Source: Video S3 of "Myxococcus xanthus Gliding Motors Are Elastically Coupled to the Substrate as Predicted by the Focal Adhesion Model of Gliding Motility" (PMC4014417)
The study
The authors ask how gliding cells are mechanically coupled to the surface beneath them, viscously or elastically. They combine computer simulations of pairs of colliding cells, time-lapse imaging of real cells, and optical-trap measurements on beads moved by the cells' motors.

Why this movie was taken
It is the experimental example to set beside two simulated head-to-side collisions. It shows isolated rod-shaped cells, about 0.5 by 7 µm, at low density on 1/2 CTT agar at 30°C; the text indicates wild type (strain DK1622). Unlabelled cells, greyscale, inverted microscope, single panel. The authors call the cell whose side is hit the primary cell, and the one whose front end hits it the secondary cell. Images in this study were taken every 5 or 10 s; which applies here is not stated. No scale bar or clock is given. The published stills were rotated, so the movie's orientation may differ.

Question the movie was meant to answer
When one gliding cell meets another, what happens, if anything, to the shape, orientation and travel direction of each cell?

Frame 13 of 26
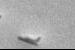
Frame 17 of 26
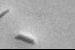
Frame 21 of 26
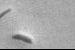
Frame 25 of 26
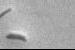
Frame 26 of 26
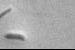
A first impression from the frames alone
The primary cell's steering changes sense only after the secondary cell's front nears its leading end. In frames 1-5 the primary cell's curved path veers toward the secondary cell's side. It then runs nearly straight through the hit on its rear. From about frames 16-19, just as the secondary cell's front approaches its leading end, its tip bends the opposite way, away from the secondary cell, and the body later follows. The notes list possible causes but do not point out this reversal of curvature or its timing. Inference: resistance to sideways pushes may vary along the cell, with the front, ahead of the first adhesions, being the steerable part. A hit on the rear would then change little, while gentle pressure near the tip would reset the course. This would make hit position as important as coupling type. A slime track or pili could also cause the turn.

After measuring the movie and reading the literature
Gliding bacterium bends away beside a new neighbour
In one collision, after a second cell slid up along its side, a gliding Myxococcus cell went from curving towards that side to curving away and turned by about 17 degrees, but lone cells turn as much, so this single event cannot show that the neighbour caused it.

This is 1 of 1 experimental collision, and the tests that would show cause (many collisions sorted by where the contact ends up, adhesion markers, force, pilus mutants) could not be run here.

A gliding Myxococcus cell lays its path with its leading end and the body follows. Did a neighbour that struck this cell's rear later reset its steering by reaching its tip?

The shape change is real. On its free edge the primary cell first curves towards the neighbour's side (front 8.6 degrees steeper than rear, frames 7-12), is near neutral in frame 15 and curves away by 17 degrees in frame 22. The body axis holds at about 19 degrees through frame 18, then falls to 2.5 by frame 26. A frozen primary with a moving drawn neighbour never changed sign, so merging of the two images is not the cause. The reversal is transient: by frame 26 the edge is back to its first sign.

The timing is partly as described. The secondary front hits the rear at frames 6-7, slides forward, and lies about 3 px (about 1 um) behind the tip from frames 15-16. The sign changes at frames 15-17 and the front angle clearly leaves the control at frame 15. A break fit puts the start earlier, at frames 9-12.5, and the tip's path may have flattened after the rear hit; both are weak. So the sign change coincides with arrival, but 'only after' is not established.

The body mostly stays on the track its tip laid. Both lone cells measured before contact turned at comparable or higher rates, 1.8 and about 4 degrees per frame against 2.2 in the late turn, though neither reversed curvature in that short record. The paper's lone cells turn 12 +- 12 degrees in 2.9 minutes, so 17 is ordinary. I favour a spontaneous tip-led turn, about 55%, over a push near the tip, about 30%; direction and timing favour the push, and one event cannot decide.

The source paper already holds most of the idea. Its model leaves the first node unattached, and it plots turning against hit position: rear hits do little; first-node hits turn even the elastic model about 37 degrees, while real cells show about 5 net with wide spread. Figure 2C stops at 90 s, about frames 15-16 by shape, with the direction called unchanged; the later turn is not mentioned. The paper scores only first contact, so a contact that slides forward is not separated. Re-scoring its existing collisions by final contact position would test this. The other two movies are simulations and cannot repeat it.

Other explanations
1. Push on the weakly anchored leading part by the secondary front (the first reader's idea), about 30%. For: timing of sign change and direction; the source model has no attachment at node 1 and predicts about 37 deg for hits there even with elastic coupling. Against: measured net change for real node-1 hits is only about 5 deg with wide spread; a possible earlier start; curvature returns by frame 26 although the neighbour stays at 3 px. Force untested.
2. Early effect of the rear hit (small sideways shift or slowing from frame 8), about 7%. For: path heading and speed drop after contact. Against: 2.4 px of travel, drift unchecked, body slope unchanged in 7-18.
3. Slime trail or leading-pole pili, about 6%. For: trail following is modelled as reorientation at the leading pole. Against: no trail visible; mean turning is similar in cells lacking twitching. Untested here.
4. Imaging artefact of merged cells, about 2%: rejected by the frozen-primary control.

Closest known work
Nearest: PMC4014417 (source, opened). Same: position dependence, unattached steerable front, spontaneous turns of this size. Left as new: the turn after the last panel of Fig 2C, and the forward-sliding contact followed by curvature reversal, in 1 event.
PMC4550276 (opened, passages only): same group's multi-cell model; nodes resist sideways displacement, trail following acts at the head node, random turns let peripheral cells leave clusters. The passages read give no pairwise record of a tip bending as a neighbour's front arrives.
PMC13056149 (not opened, abstract opening): diatoms change path curvature by switching contact sites; no collision.
PMC12956854 (not opened, abstract opening): curved gliding in filamentous cyanobacteria; no collision.

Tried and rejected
Free two-cell fit: usable to frame 13, then the curves cross. Constrained fit: residuals higher after frame 13 and seeded at 3 px; used only for front positions, cross-checked by the width shoulder. Its primary centreline in frames 23-26 does not show the same reversed curvature as the edge, so the late shape claim rests on the edge alone. Shadow artefact: rejected by the frozen-primary control. Late drift: rejected with the third cell. Whole-cell sideways sweep: mostly rejected. A firm 'bend starts before arrival' claim: my own first reading, weakened because only the break fit supports it and the frame-by-frame departure is clear only from frame 15. Eight searches found no earlier pairwise record of delayed front steering; they cover titles and abstracts of open papers only.

